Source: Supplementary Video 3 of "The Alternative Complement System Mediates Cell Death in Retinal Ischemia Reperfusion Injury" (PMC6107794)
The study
The authors use a mouse model in which a needle in the front chamber of the left eye, connected to a raised saline reservoir, increases the intraocular pressure for 45 min; the needle is then withdrawn. They ask whether complement contributes to the retinal injury that follows.

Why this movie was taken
It is part of checking the surgical model directly. It is a colour video of the fundus (the back of the eye, with retina and retinal vessels) of a living, anaesthetised mouse with dilated pupils, taken with a Micron III retinal imaging microscope. There is a single panel in natural colour, with no fluorescent marker. It covers the change from the raised-pressure (ischemia) phase to the phase after needle removal; the word "Reperfusion" is printed on late frames. Companion videos show the start of ischemia and fluorescein angiography. Strain for this video (probably wild-type C57BL6), frame interval and scale are not stated.

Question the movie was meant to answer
Do the retinal vessels and the colour of the retina change when the needle is removed, and if so how and how quickly?

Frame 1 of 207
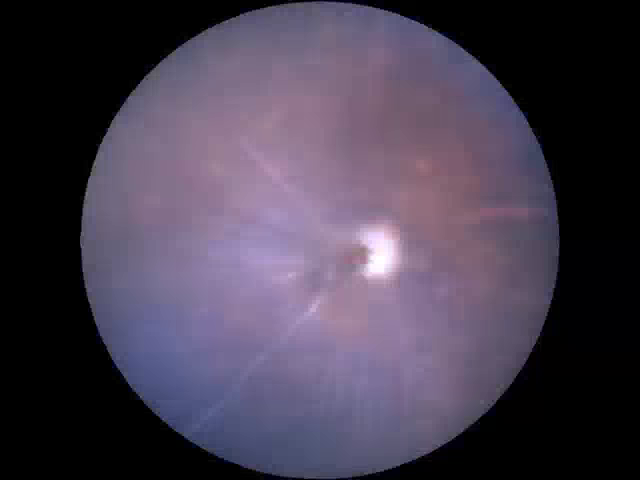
In the mouse eye, the central retinal artery enters at the optic disc and branches into arterioles that radiate across the inner retina. Capillaries supply the ganglion cells and inner neurons, and venules carry blood back to the disc, while the choroid behind the pigment epithelium feeds the photoreceptors. Blood enters only while arterial pressure exceeds the pressure inside the eye, because the thin-walled vessels otherwise collapse. Haemoglobin gives the contrast here, so a perfused vessel should appear as a continuous, dark blood column. Needle withdrawal will test whether these vessels refill once the compressing pressure falls, the step that starts reperfusion injury.

The retina now looks ischemic. Most radial vessels show no blood column, and the one running from the disc toward the periphery in the close-up is only a thin, pale line. A faintly blood-tinted segment on the opposite side probably holds residual, trapped blood. The fundus is dull and greyish-pale, consistent with emptied retinal capillaries and perhaps a compressed choroid, though corneal haze under high pressure could also mute it. The disc is white and nearly saturates the camera. In the companion recording of what appears to be the same eye, it is pink and crossed by vessels before the pressure rises, so the whiteness is probably ischemic pallor as well as reflection. The small brown spot at the disc is already there before ischemia, so it is a fixed feature rather than trapped blood. A still frame cannot prove that flow is zero.

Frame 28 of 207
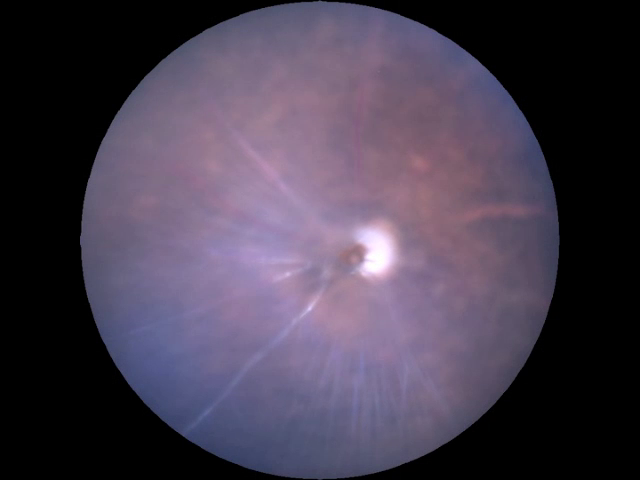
The retina stays ischemic through this interval. No blood column advances from the disc, the pale vessel running from it to the periphery remains unfilled along its length, and the fundus does not redden. The extra detail comes from the video sharpening after its first frames, so I would not read it as refilling. Pressure in the eye is probably still high enough to keep inflow very low, although slow flow of a few cells would be invisible here.

Many of the fine pale lines fanning out from the disc are probably bundles of ganglion cell axons in the nerve fibre layer rather than emptied vessels. Faintly red segments keep their position and tint: a broad one toward the periphery, a narrow one heading away from the disc, and a thin streak between the dense axon bundles. In the companion recording of ischemia onset, the narrow vessels lose their blood first while broad ones in the places of this streak and the peripheral segment thin down and keep some. These segments therefore probably hold residual blood, trapped mainly in venules and barely moving. The steady state gives a useful baseline: these vessels do not refill spontaneously over this interval.

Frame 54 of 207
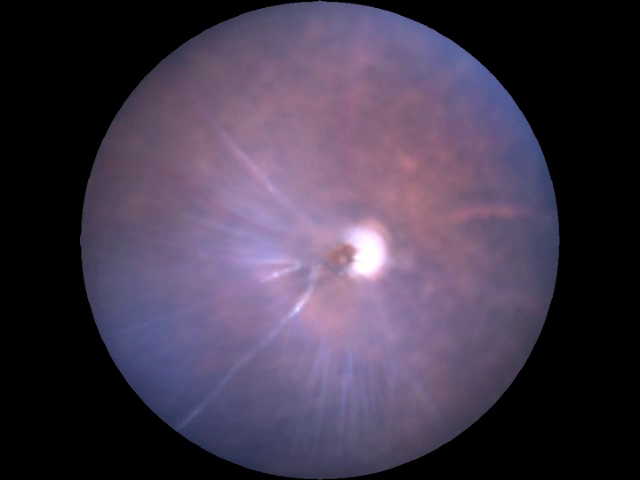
The retina remains ischemic, and none of its vessels refills. The pale vessel leaving the disc toward the periphery still carries no visible blood column along its length. The blood-tinted segments stay in the same places relative to the disc, so no refilling front has passed through them.

On the side of the disc with the densest nerve fibre bundles, the faint reddish streak between the axon bundles looks easier to trace, but it was already there with similar tint and course earlier in the interval. It lies where a broad vessel ran in the companion recording made before the pressure rose, so it is probably residual blood in a compressed venule rather than new inflow. The peripheral background dims, the disc brightens and the axon bundles sharpen over the same frames as the eye drifts sideways, so altered illumination or less haze explains the clearer view. True reperfusion should add continuous blood columns to several vessels, including the pale one, and should redden the tissue between them. Neither has happened, so arterial inflow is probably still largely blocked.

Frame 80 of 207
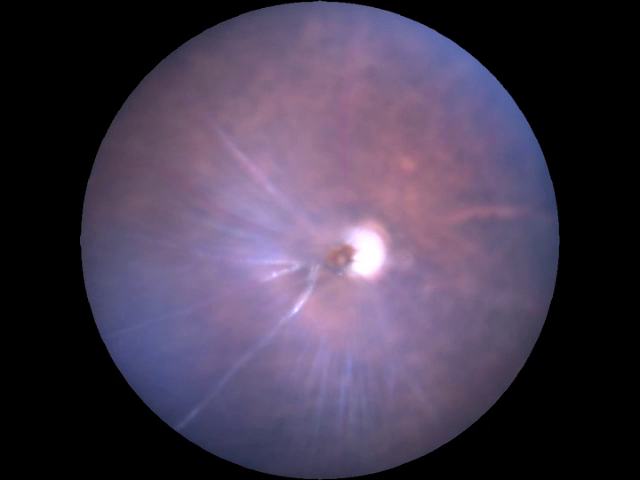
The retina is still ischemic, and its vessels show no convincing change. The pale vessel running from the disc to the periphery stays empty of visible blood along its whole length, and the blood-tinted segments neither lengthen nor join up with the disc. The tissue between them does not redden; small shifts in its tint come and go with eye drift and lighting.

The faint reddish streak between the axon bundles has not grown into a continuous column, as it should if arterial pressure were now driving blood in, which strengthens the reading of residual blood in a compressed venule. The pressure inside the eye probably still opposes most inflow. The broad peripheral segment, blurred and orange-tinted, lies on the course of a broad retinal vessel that reached the disc in the companion recording before the pressure rose. It is therefore probably the outer part of a retinal venule that has emptied or flattened nearer the disc, rather than a choroidal vessel.

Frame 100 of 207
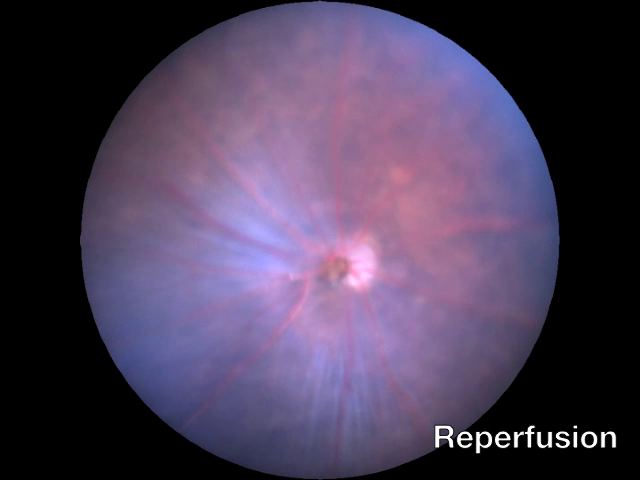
The retina is reperfusing: arterial pressure now exceeds the pressure inside the eye, and the collapsed vessels reopen. Nothing fills until frame 92, about ten frames after the printed label begins to appear; at frame 94 blood enters several narrow radial vessels at once. The pale, empty vessel running from the disc reddens most strongly near the disc at first and is still pale at its far end, then carries blood along most of its length by frames 98–100. Filling outward from the disc marks it as an arteriole, and in the companion angiogram the same narrow vessels also take up dye first.

The broad vessel beside the dense axon bundles starts to deepen only a few frames later, at frames 96–100, and more in its peripheral part than at the disc, as a venule should if its blood arrives through the capillaries. The other broad vessel is still incomplete near the disc. The fundus reddens around it, suggesting that capillaries, choroid or both are refilling, but not on the side of the dense axon bundles.

The disc turns from white toward pink, with vessels crossing it, so ischemic pallor is reversing. The whole fundus shifts smoothly as the vessels fill, so the eye turns or moves as the pressure is released, and the smoothness argues against a cut in the film. Restored inflow brings oxygen, but in other work also oxidative and inflammatory stress, which is not visible here.

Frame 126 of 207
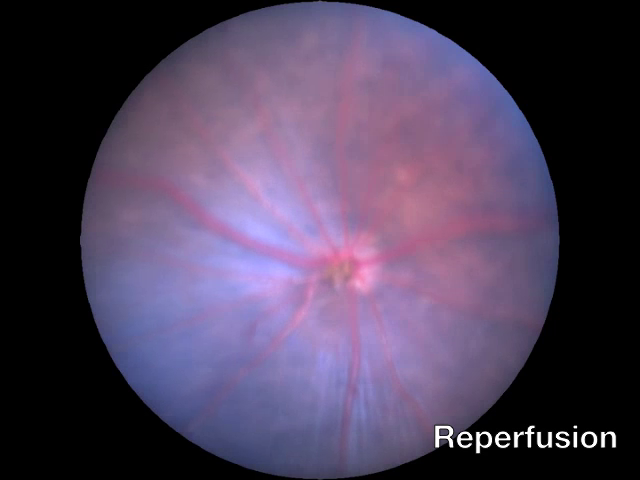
The retina completes its circuit as the venules fill and drain to the disc, following the first inflow through the arterioles. The broad vessel on the reddened side held blood mainly in its peripheral part at the start of this interval; by frames 102–104 it is a continuous column reaching the disc. The broad vessel beside the dense axon bundles widens and darkens at the same time, its disc end last, and a third broad vessel on another side of the disc deepens with them. Filling from the periphery toward the disc, a few frames after the narrow vessels, identifies these as venules. In the companion angiogram the same vessels also brighten later than the narrow ones. The segment next to the disc probably fills last because venous pressure is lowest there and collapse persists longest.

The disc reddens further as blood crosses it. From first arteriolar blood to venules reaching the disc takes about ten frames. The fundus rocks regularly about every 11 frames; if this is breathing, which is probable, blood crossed the retinal circuit within about one breath. The columns then hold nearly steady, so large-vessel refilling is fast and soon plateaus. Meanwhile the tissue on the axon-bundle side grows brighter rather than redder, which could be more scatter from the inner retina or a change in the light path. Capillary flow remains unproven in this view.

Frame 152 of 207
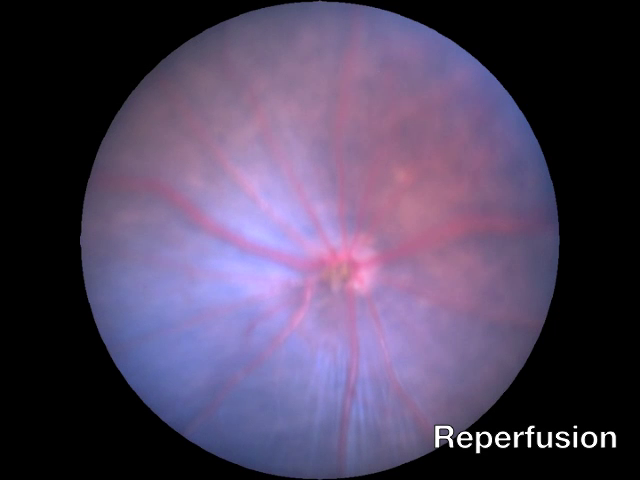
The reperfused retina holds its vessels in a steady state: they keep continuous blood columns to the disc, and none re-collapses or visibly narrows. Arterial pressure probably now stays well above the pressure inside the eye, so vessel calibre is set by ordinary wall tone and filling rather than by compression. The broad venules keep their width and darkness, the slimmer, paler vessels between them stay filled, and the disc remains pink. Slight changes in how sharply fine branches show near the disc come and go with eye drift and focus, so I would not read them as new filling.

The fundus does not redden further. The side with the pale nerve fibre bundles and the adjoining tissue instead keep brightening by several per cent and become slightly less red, while the reddened side holds its tone. Early swelling of the inner retina would scatter more light and could do this, but a clearing cornea or a slow shift in the light path would too, so I would not call it oedema. No haemorrhage appears. Stable columns show that the large vessels stay open, but not how fast blood moves. In the mouse retina, some capillaries stay constricted after an occluded artery reopens, despite normal flow in upstream arterioles [PMC6701129]; such patchy no-reflow could be missed here.

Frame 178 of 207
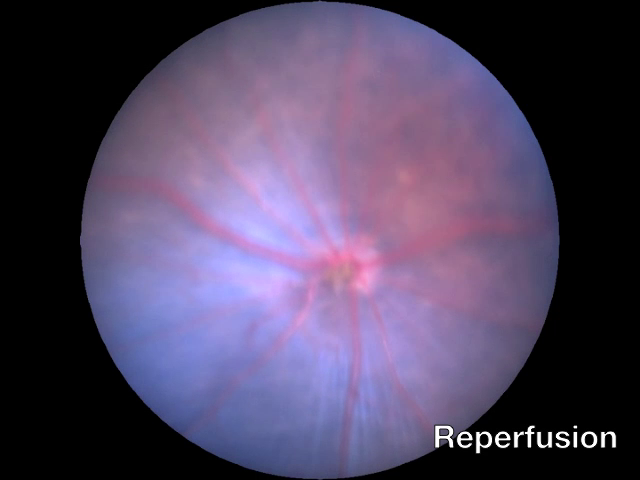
The reperfused retina did not visibly change over this interval. Blood columns stay continuous from the periphery to the disc in both the broad, presumed venules and the slimmer vessels, and the disc stays pink. Fine branches beside the disc soften slightly at the end, but the axon bundles blur with them, so this is focus rather than loss of blood.

The persistence suggests that the pressure across the vessel walls has settled at a level that keeps them open. In other retinal ischemia models, flow can overshoot as accumulated metabolites relax the arterioles, then fall below normal later. No progressive widening or narrowing appears here, although small calibre changes would be hard to resolve and faster flow need not alter a vessel's colour or width. Leukocyte adhesion, complement deposition and neuronal injury could not be seen in this view, so the open vessels confirm reperfusion of the large vessels but not recovery of the tissue.

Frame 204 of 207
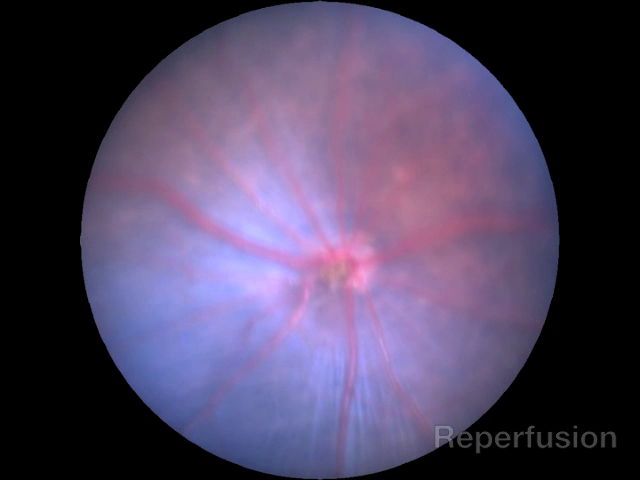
The reperfused retina stays open to the end of the movie, with no visible change. The broad venules and the slimmer radial vessels keep continuous blood columns to a pink disc. Even the faint vessel crossing the dimmer periphery stays traceable, so no sector loses its large-vessel supply again. Small differences in sharpness follow eye drift and focus.

Taken together, the vessels behave as a compressed circulation would when the pressure on it is released: they stay poorly filled, refill in order from arterioles to venules, then plateau. The fundus has rocked at the same regular, probably respiratory, rhythm throughout, so the refilling took roughly one breath and the open state has lasted about nine, although real times are not stated. This supports reversible mechanical compression over a lasting clot in the large vessels as the main block. Capillary plugging remains possible; the companion angiogram shows small branches brightening, but not that all reopen. In other work on mouse retina, the complement protein C1q is raised by three days after ischemia and ganglion cell loss is measured at four weeks [PMC4806521], so this early plateau says little about whether the neurons survive.

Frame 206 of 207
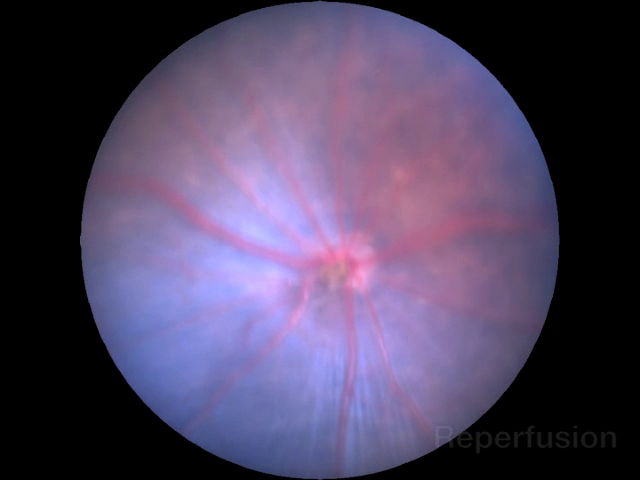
The reperfused retina does not visibly change over these last frames. The broad venules and the slimmer radial vessels still carry continuous blood columns to a pink disc, and the faint vessel crossing the dim periphery remains traceable, so inflow and venous drainage probably continue at a pressure that keeps the walls open. The interval is too short to test for slower changes in vessel tone, and whether every capillary bed has reopened remains unknown.

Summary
The mouse retina receives blood from arterioles that radiate from the optic disc, and venules return it there. Flow continues only while blood pressure exceeds the pressure inside the eye. Through frames 1–92 the retina is ischemic: most radial vessels lack a blood column, one shows only as a pale line, and a few segments, mainly in venules, keep residual blood that does not move. At frame 94 blood enters the narrow arterioles from the disc outward, and they are filled by about frame 100. The broad venules follow, filling from the periphery toward the disc by about frame 104. The disc turns from white to pink and the fundus reddens on one side. The vessels then hold to frame 206, with no visible re-collapse or haemorrhage, while the axon-bundle side slowly brightens. This sequence fits mechanical compression that is relieved when pressure falls, rather than a lasting clot in the large vessels.

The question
Yes, both change. Vessels that are pale or invisible through frame 92 carry continuous blood columns from about frame 104 to the end. The disc regains about the red tone it has before ischemia in the companion recording; redness increases only on one side of the fundus and only partly regains that earlier tone, while the axon-bundle side becomes brighter and less red. Arterioles fill within about six frames and venules within about ten of the first inflow. The eye's regular rocking, every 11 frames and probably breathing, makes this about one breath. The smooth shift of the fundus through the change argues against a cut. The interval in seconds is not stated, and needle withdrawal itself is not seen; the printed label starts to appear about ten frames before the first blood. Flow speed and capillary perfusion remain unmeasured.

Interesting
First, a venule keeps blood peripherally during ischemia and fills last beside the disc. The companion recording of ischemia onset shows the matching loss, with blood fading at the disc end while the periphery keeps it. Venous pressure is lowest near the exit, so this segment may collapse most readily and reopen last. I am fairly confident about the order, less about the cause. Stepwise pressure reduction with fast angiography would test it.

Second, the empty vessel seen as a bright line is a slender arteriole, and the companion shows it whitening as it empties, whereas the venules thin to faint red streaks. Emptied arterioles may reflect light from their thicker, muscular walls while venules flatten. Confidence is moderate for the pattern and low for the cause; optical coherence tomography, followed by smooth-muscle actin staining of the same vessels, could check.

Third, the very bright disc dims and reddens as vessels refill, and in the companion it whitens equally fast as they empty. The reversal links its colour to perfusion, probably through the disc capillaries, although a disc pushed backward by pressure and then recoiling could add to it. Confidence is moderate that perfusion contributes. Optical coherence tomography with angiography, under fixed illumination, could separate shape change from perfusion.

